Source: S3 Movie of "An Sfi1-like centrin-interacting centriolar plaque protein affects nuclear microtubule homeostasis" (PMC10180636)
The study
The authors study PfSlp, a protein of the centriolar plaque (the parasite's centrosome), in parasites growing inside human red blood cells. They lower its level and examine growth, DNA replication, microtubules and nuclear division. In this stage the parasite divides its nucleus several times before forming daughter cells.

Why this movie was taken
It is the knock-down case, to be compared with the same line untreated and with treated wild type. The Slp line carries PfSlp tagged with GFP and a glmS ribozyme; glucosamine (3.5 mM, added about 24 h before imaging) triggers loss of its mRNA. Magenta is SPY555-Tubulin, a live microtubule dye; grey is transmitted light. Left panel: magenta alone; right panel: magenta over grey. Airyscan confocal maximum projections of z-stacks about 6 µm deep, one every 10 min, clock 0 to 1020 min. The image is given as 10 x 10 µm (presumably each panel); no scale bar.

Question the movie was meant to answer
How do the microtubule structures form and change over time when PfSlp is reduced, as the parasite enters nuclear division?

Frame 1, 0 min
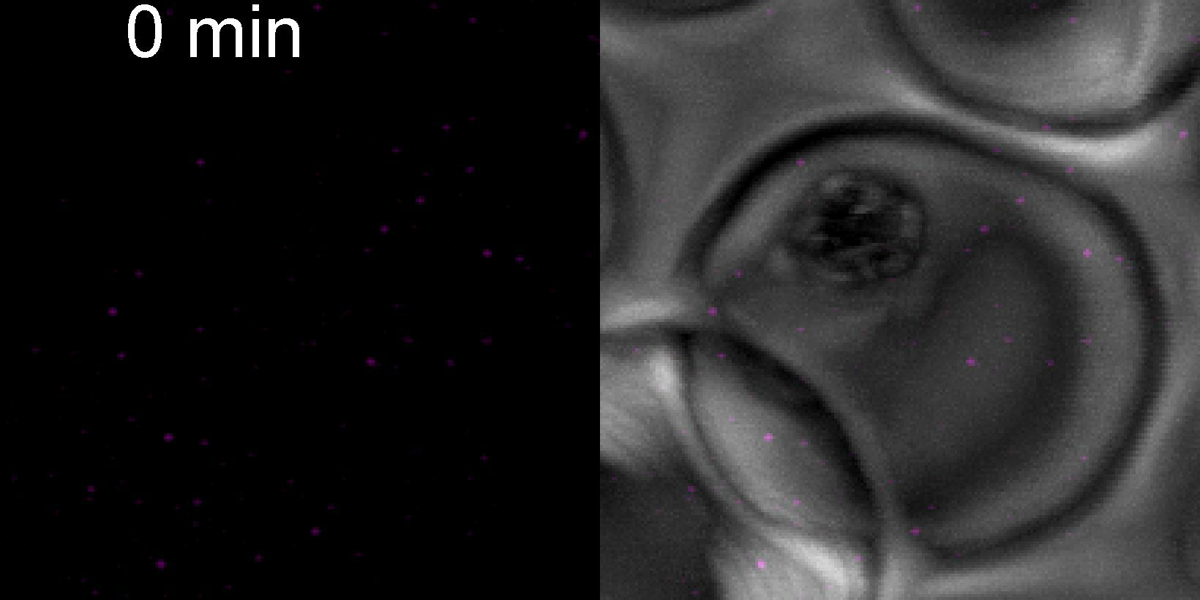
A single *P. falciparum* parasite is growing inside a human red blood cell and has not yet built detectable microtubules. Its dark, clumped hemozoin, the crystallised waste of haemoglobin digestion, marks the food vacuole near one edge of the host cell. The smoother region beside it is probably parasite cytoplasm and nucleus, though its border with the host cell is hard to trace. This much pigment points to a trophozoite, before or near the start of schizogony.

In schizogony, nuclei divide repeatedly without the nuclear envelope breaking down. From other work, a centriolar plaque embedded in that envelope nucleates microtubules inside the nucleus. These first form a hemispindle, then reorganise into a compact bipolar spindle, which elongates as chromosomes separate; plaques then persist for further rounds.

Glucosamine, added a day ago, should have activated the glmS ribozyme and lowered PfSlp, although some protein may remain and its GFP is not shown. The test is whether the plaque can still start, limit and reorganise microtubules.

SPY555-Tubulin labels no focus or fibre in the parasite. The faint specks also lie over neighbouring cells and outside them, so they are background. The lack of signal fits a stage before spindle assembly and is not yet evidence of a defect.

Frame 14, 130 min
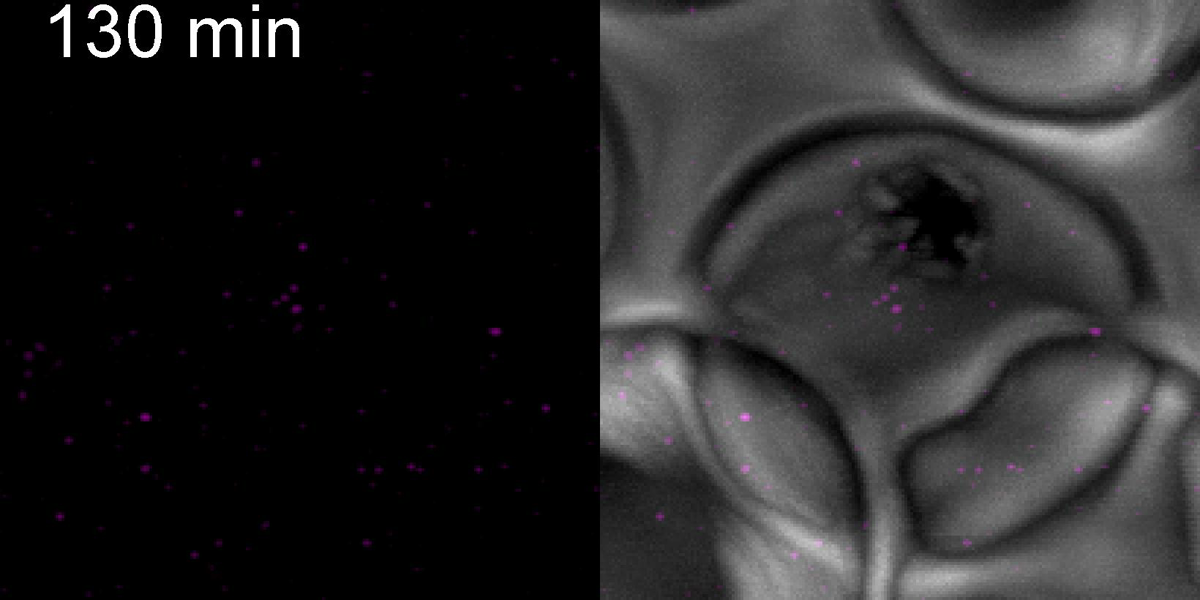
The parasite has probably started to nucleate microtubules, but only a small, weak assembly so far. From about 40 min, SPY555-Tubulin gathers beside the food vacuole. It returns to nearly the same spot through 60, 90 and 110 min as a short streak or tight cluster, then at 130 min is only a few loose specks. Scattered background would not keep returning there, so this is probably an early hemispindle growing from a centriolar plaque. The dimming may mean unstable microtubules, or just signal near the detection limit; a second cluster recurs over a neighbouring cell, so the identification is tentative. No bipolar spindle has formed. Nucleation therefore seems possible with reduced PfSlp, but a defect cannot yet be judged.

The hemozoin crystals shift and re-pack, as expected for crystals loose in the food vacuole. The host is now dome-shaped against an adjacent red cell, so part of the smooth region first assigned to the parasite may have been host or overlapping neighbour.

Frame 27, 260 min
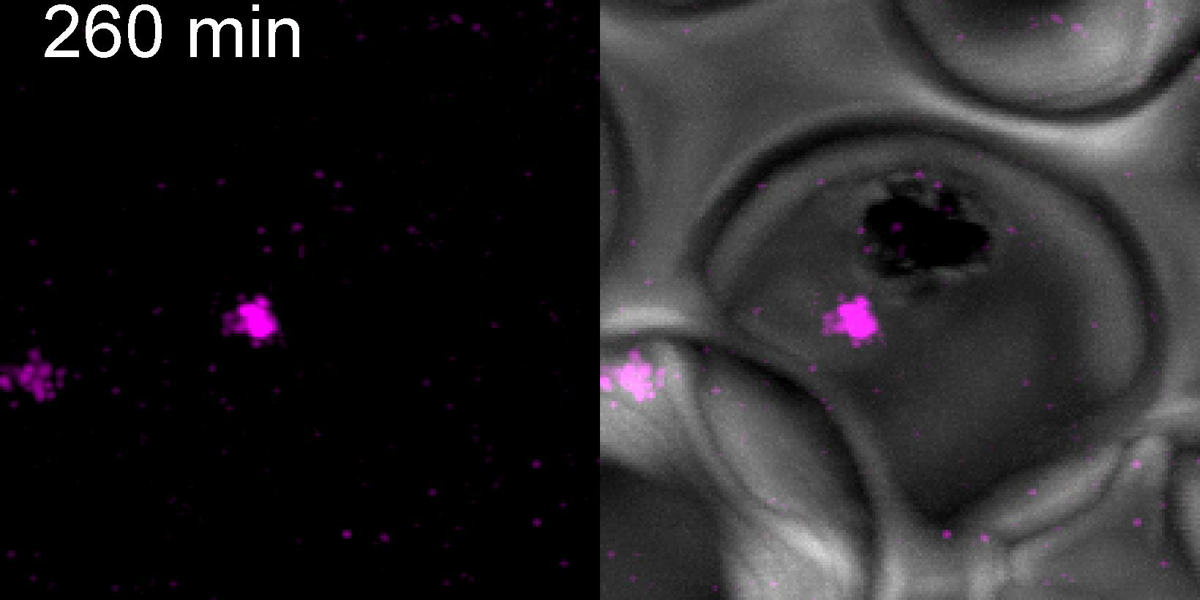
The parasite has now collapsed its faint early microtubules into a lasting compact assembly, so nucleation and tubulin polymerisation still work with PfSlp reduced. SPY555-Tubulin stays sparse beside the food vacuole through 150 and 170 min, forms a small focus at 180-190, and is bright by 200. It is compact and slightly elongated at 220 min, rounder by 240, and at 260 min just under 1 µm across with short ragged projections. This is probably the mitotic spindle stage: in other work, hemispindles collapse into a brighter, compact spindle about 0.6 µm long with two plaques close together (PMC8473725). The untreated and treated wild-type controls go through the same faint-then-compact sequence. The two poles are not resolved here, and no elongation or separation into two masses is visible.

The faint earlier cluster was probably a flickering hemispindle; stable assembly starts between 170 and 200 min. The second cluster, at the edge of the field, also persists and brightens, so it may be microtubules in another parasite rather than background.

The neighbouring red cell has moved away, and the host, no longer indented, has rounded out.

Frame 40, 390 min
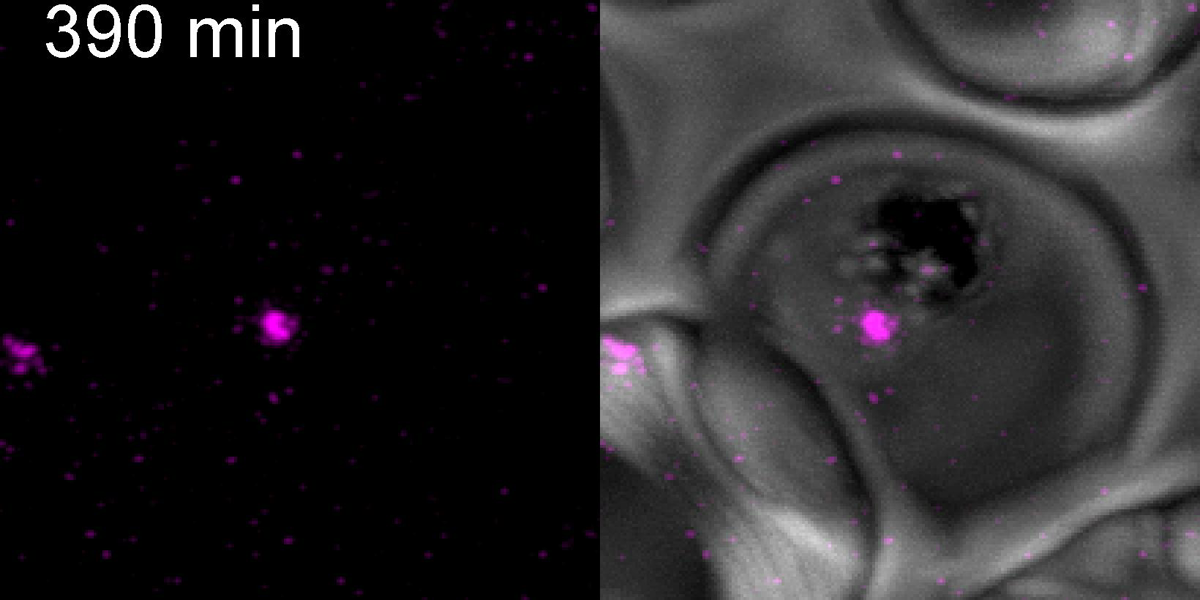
The parasite holds its microtubules in one compact spindle for most of the interval and does not divide it. The SPY555-Tubulin focus stays about 0.8-1.1 µm across: slightly drawn out at 280 min, round at 300, fuller with short points at 350 and 370. It gains tubulin up to 360 min, though the other parasite's cluster brightens too, so part of this may be a general rise in dye signal. At 390 min the focus shrinks to about 0.7 µm and loses some 40% of its tubulin within 10 min, more than the other cluster does, so spindle microtubules are probably starting to come apart or reorganise.

No long fibres, lasting bipolar axis or second mass appears about 200 min after stable assembly. In the untreated and treated wild-type controls, the compact focus lasts roughly 130-150 min before the spindle extends. This one is somewhat long, but with single cells to compare that could be ordinary variation.

A neighbouring red cell presses on or overlaps the host from 280 to 370 min and is gone by 390. The focus and hemozoin stay together on the opposite side, so the parasite probably occupies that side, and much of the smooth region is host cytoplasm.

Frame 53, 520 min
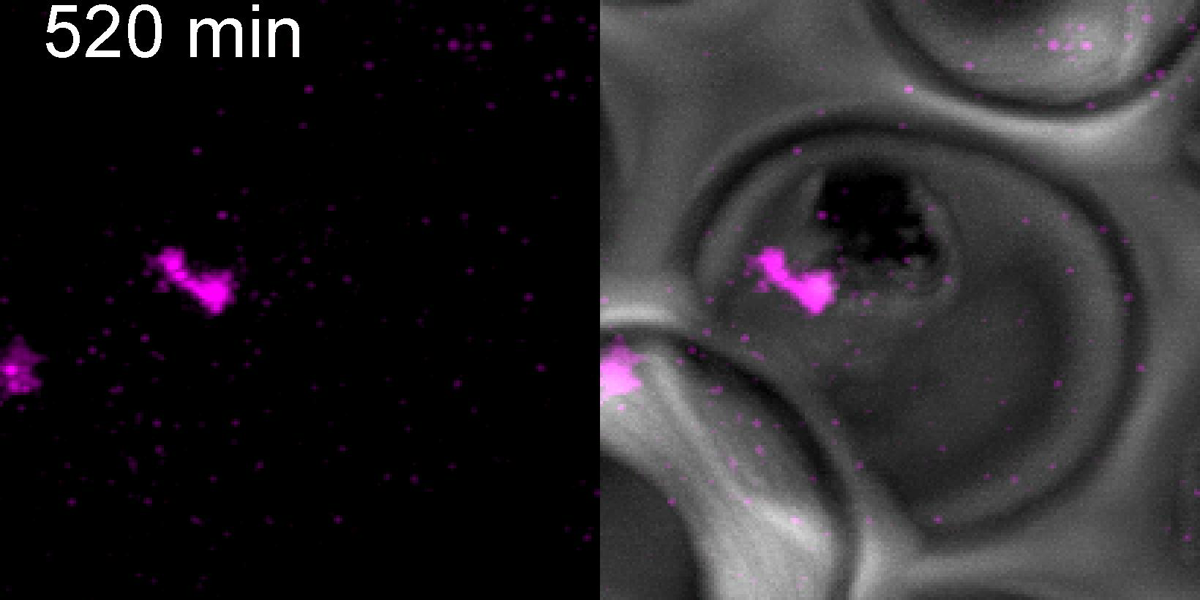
The parasite appears to try to extend its spindle, then draws the two halves back together. SPY555-Tubulin spreads at 400 min into a loose, dim patch, lengthens to about 1.5 µm by 430-440 min, and by 480-490 resolves into two faint clusters about 1.2-1.4 µm apart with almost no signal between them. In the untreated and treated wild-type controls the compact spindle also loosens just before it extends, and in the wild type it dims as well. The fading here is therefore probably normal reorganisation rather than an effect of low PfSlp.

The next step differs. In both controls the ends move to about 3 µm apart and become separate foci. Here the clusters instead brighten and close to roughly 0.8 µm apart by 510-520 min, joined by a thick bridge, while their tubulin about doubles. A first extension that fails and collapses would explain this, and would fit plaques that cannot hold or push apart the spindle poles when PfSlp is low. Two linked hemispindles, or a pair tilting along the viewing axis, remain possible. Without a DNA or plaque marker, nuclear division cannot be claimed.

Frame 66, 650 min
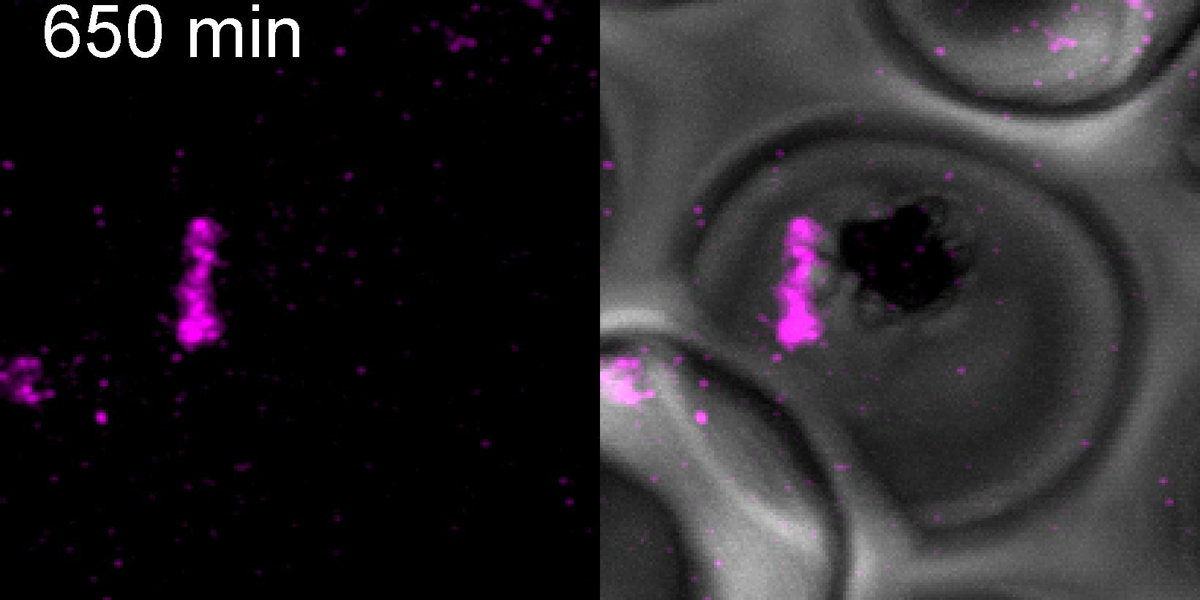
The parasite now holds its microtubules in one continuous rod that lengthens slowly but does not split, most likely a bipolar spindle beginning to extend inside the nucleus. The SPY555-Tubulin dumbbell looks rounded and only about 1.1 µm long at 550 min, becomes a bar just under 2 µm long at 560, shortens to about 1.3-1.5 µm from 570 to 600 min, then grows from roughly 1.8 µm at 610 to just over 2.2 µm at 650 min. The short phases are probably the rod tilting along the viewing axis, since its direction also swings widely between frames, though brief collapses are possible. Tilt could likewise explain part of the later growth.

By 650 min the rod is thinner, with most tubulin at one end, as if its microtubules were sliding apart or being lost unevenly. This weakens the idea of a complete stall. In the untreated control, however, the spindle passes from loosening to separated ends in about 30 min, and in treated wild type in about an hour. This one looks slow, consistent with low PfSlp but not proof of it. Nuclear division remains unshown.

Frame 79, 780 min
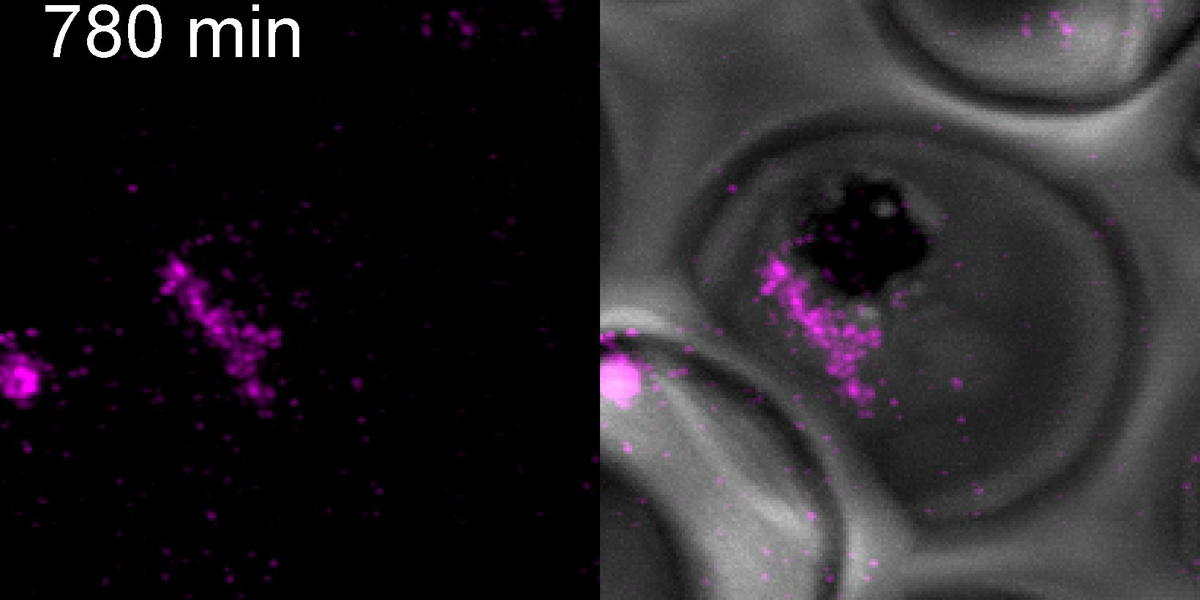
The parasite goes on extending its microtubule rod but still does not break it into two. The SPY555-Tubulin rod grows from just over 2.2 µm at 650 min to about 2.5 µm at 690 and 3 µm at 740, then stays near 3 µm. It thins as it lengthens, as expected if antiparallel spindle microtubules slide apart. A gap opens toward one end at 720 min, closes by 740, and returns at 750 and 770 before closing again, so the rod is weak there but not lastingly split. The lengthening persists while the rod swings from one slant to the opposite one, probably with the nucleus turning, so tilt alone is a weaker explanation than before.

By 780 min the rod is ragged, with tubulin spreading sideways from one half. Its total tubulin fell by about a quarter between 670 and 690 min but has hardly changed since. The microtubules are therefore probably losing bundling rather than depolymerising, perhaps because weakened plaques no longer anchor them well. No two compact, separated foci have formed, as they do in the controls within about an hour of spindle loosening. Extension over hours is unusually slow.

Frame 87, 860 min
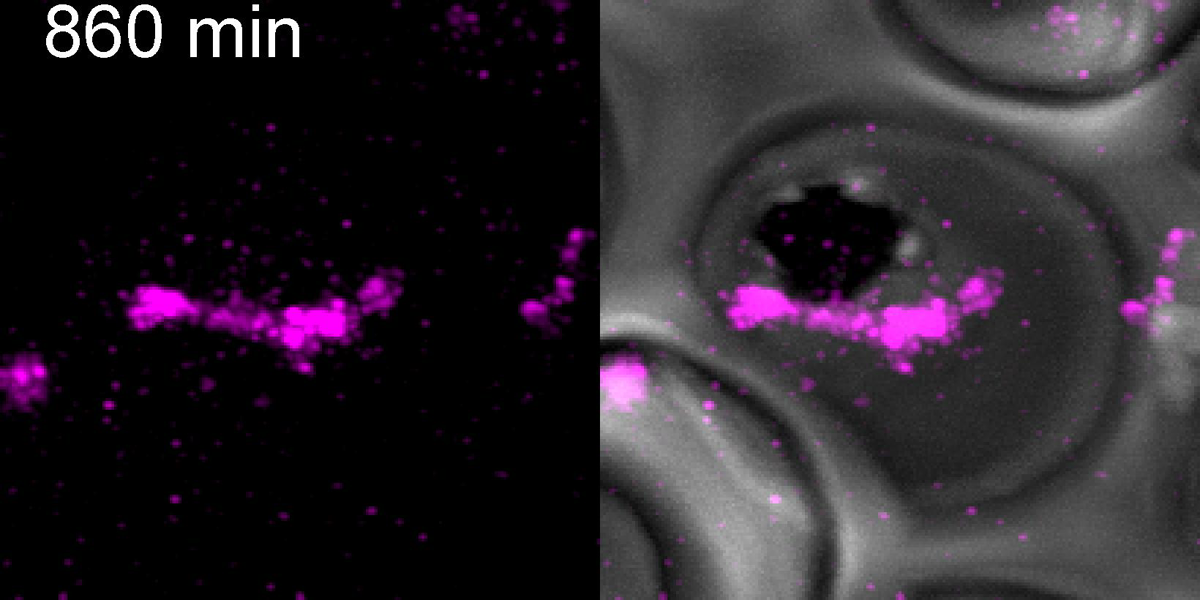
The parasite is now adding microtubule polymer to its spindle-like rod, mainly at the ends and beside it, and the rod lengthens again. It is straight and tight by 790 min, so the loosening at 780 was brief, and it stays about 3.0-3.4 µm long to 820 min. SPY555-Tubulin in the array then rises almost threefold by 860 min, while the rod reaches about 3.5 µm at 830 and just under 4 µm at 840-850. The other parasite's cluster does not brighten over those 40 min, so this is probably real assembly.

A side mass bulges from one half at 840 min and stands a little under 1 µm from the rod's axis, beside its middle, at 850, with a faint cluster beyond that half's end. By 860 the mass has drawn in against the rod and a brighter arm reaches the cluster's position, taking the array to about 4.5 µm. That last jump is therefore probably added or splayed microtubules, not spindle sliding alone. Bright ends joined by a weaker bridge suit a late extended spindle, with plaques starting new arrays before separation. Poor anchoring or bundling with low PfSlp could also cause the branching. The bridge persists, so division remains unshown.

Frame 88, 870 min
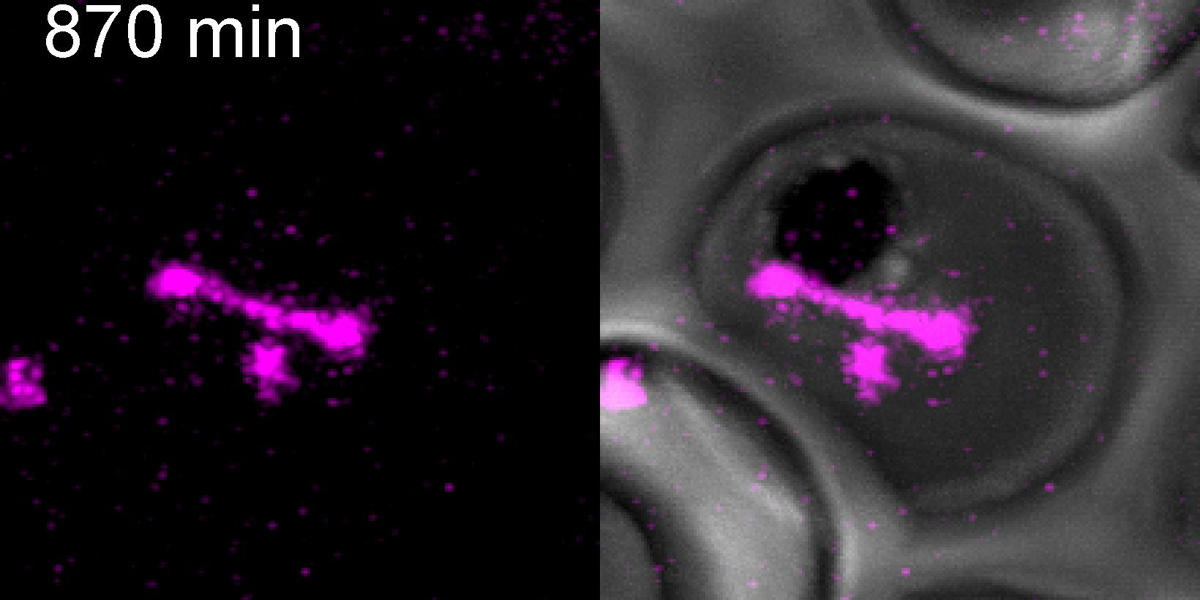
The parasite again has a third microtubule mass beside the middle of its spindle-like rod, so the array is no longer a simple two-ended structure. The arm that extended the array to about 4.5 µm at 860 min is gone. The rod is back to just under 4 µm, with two bright ends and a tight, unbroken bridge, which supports reading that jump as added or splayed microtubules rather than spindle sliding.

The SPY555-Tubulin mass is ragged, about 1 µm long and brighter than before. It sits nearly where the side mass stood at 850 min, a little under 1 µm from the rod's axis, after drawing in at 860. Returning to one place beside the rod suggests a repeated site of microtubule growth or attachment more than the 860 min arm swung to a new position. An extra plaque nucleating its own array, or a bundle detached from a weakly anchored pole, would fit low PfSlp; a hidden link in the projection is also possible. The rod itself has not split, so this mass is not evidence of nuclear division.

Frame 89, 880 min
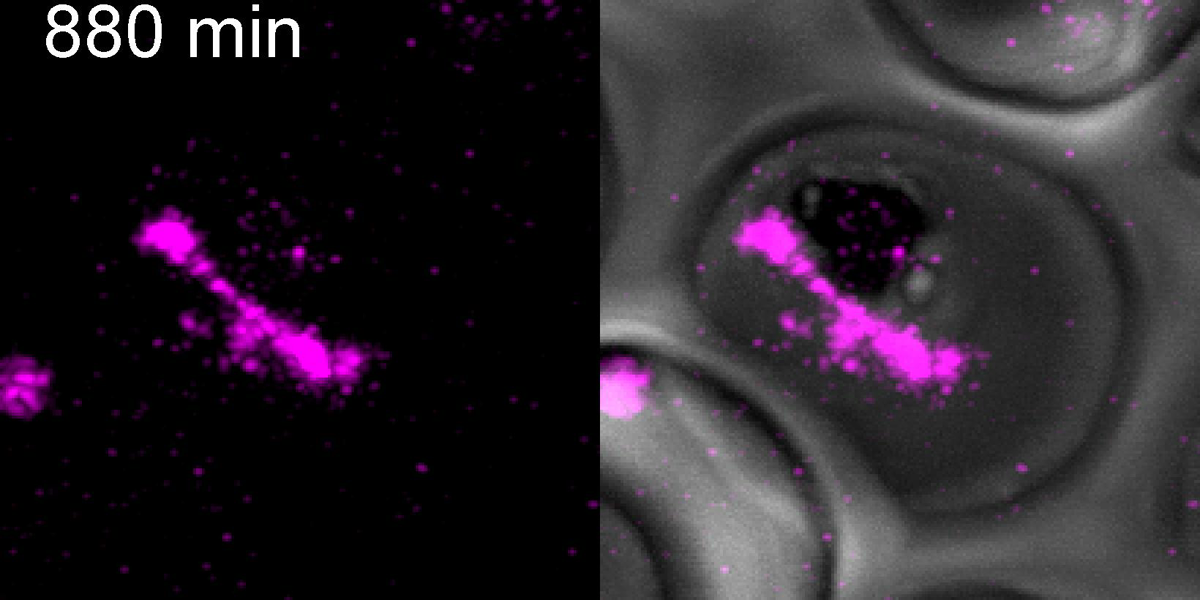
The parasite has not kept the third microtubule mass as a separate array. At 880 min, weaker, ragged SPY555-Tubulin signal lies against the same half of the rod, with a small faint cluster farther out and a new one just beyond that half's bright end. The mass probably lost polymer or swung back against the rod, while short microtubules grew or splayed at the end; overlap in the projection could mimic the rejoining. Such a rapid change weakens the idea of a stable extra plaque with its own array, and favours loosely bundled or poorly anchored microtubules, as low PfSlp might cause.

The rod itself barely lengthens: its two bright ends remain about 3 µm apart, and the new tip cluster accounts for most of the extra reach. The rod has turned as the hemozoin shifted, probably with the nucleus. Its bridge is thin and beaded toward the other end but still unbroken, so the spindle-like array has not split.

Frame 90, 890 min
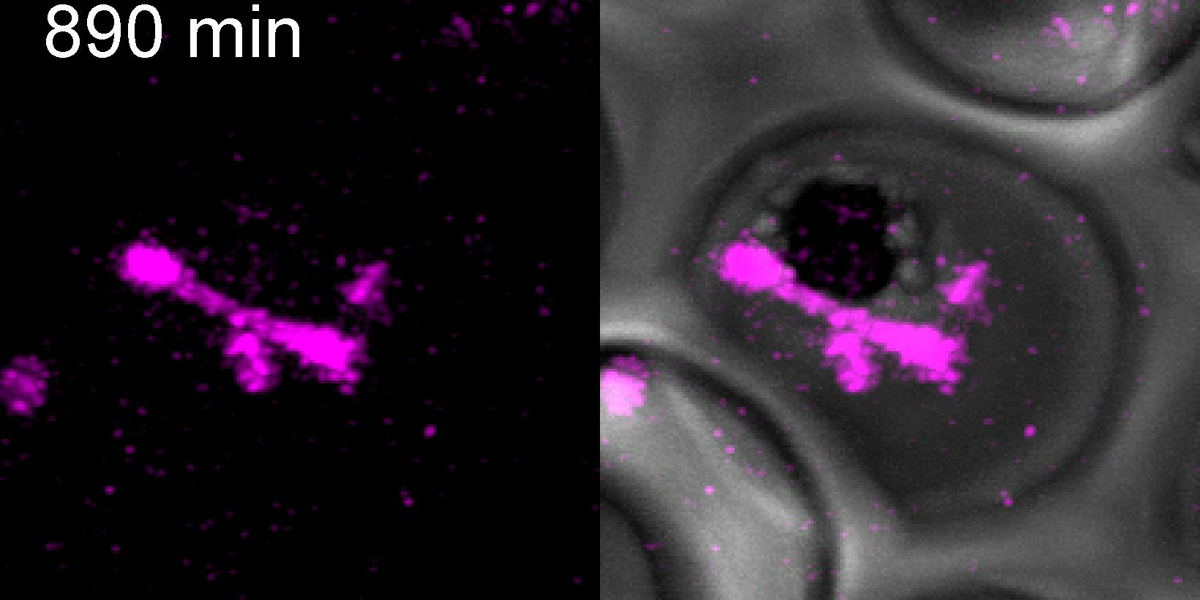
The parasite now has two side assemblies next to its spindle-like rod, so its microtubules are becoming more multi-armed while the rod still does not split. The ragged SPY555-Tubulin signal near the middle of the rod has gathered into a bright branch about 1 µm long that touches the rod. A separate short streak, just under 1 µm long, lies about 1 µm from the brighter half's end. The small cluster at that tip is gone, so the streak may be that bundle released or swung away, or it may be new growth.

The middle branch has come back close to where it was at 870 min, so I dismissed a lasting extra nucleation site too readily. An extra plaque, or a bundle repeatedly splaying from a weakly anchored pole, could each explain it, and both would fit low PfSlp.

The rod's bright ends are now a little over 3 µm apart, up from about 2.8 µm at 870 min and 3.0 at 880, and its bridge is more continuous than at 880. Slow spindle elongation is probably continuing without the bridge being cut, and nuclear division remains unshown.

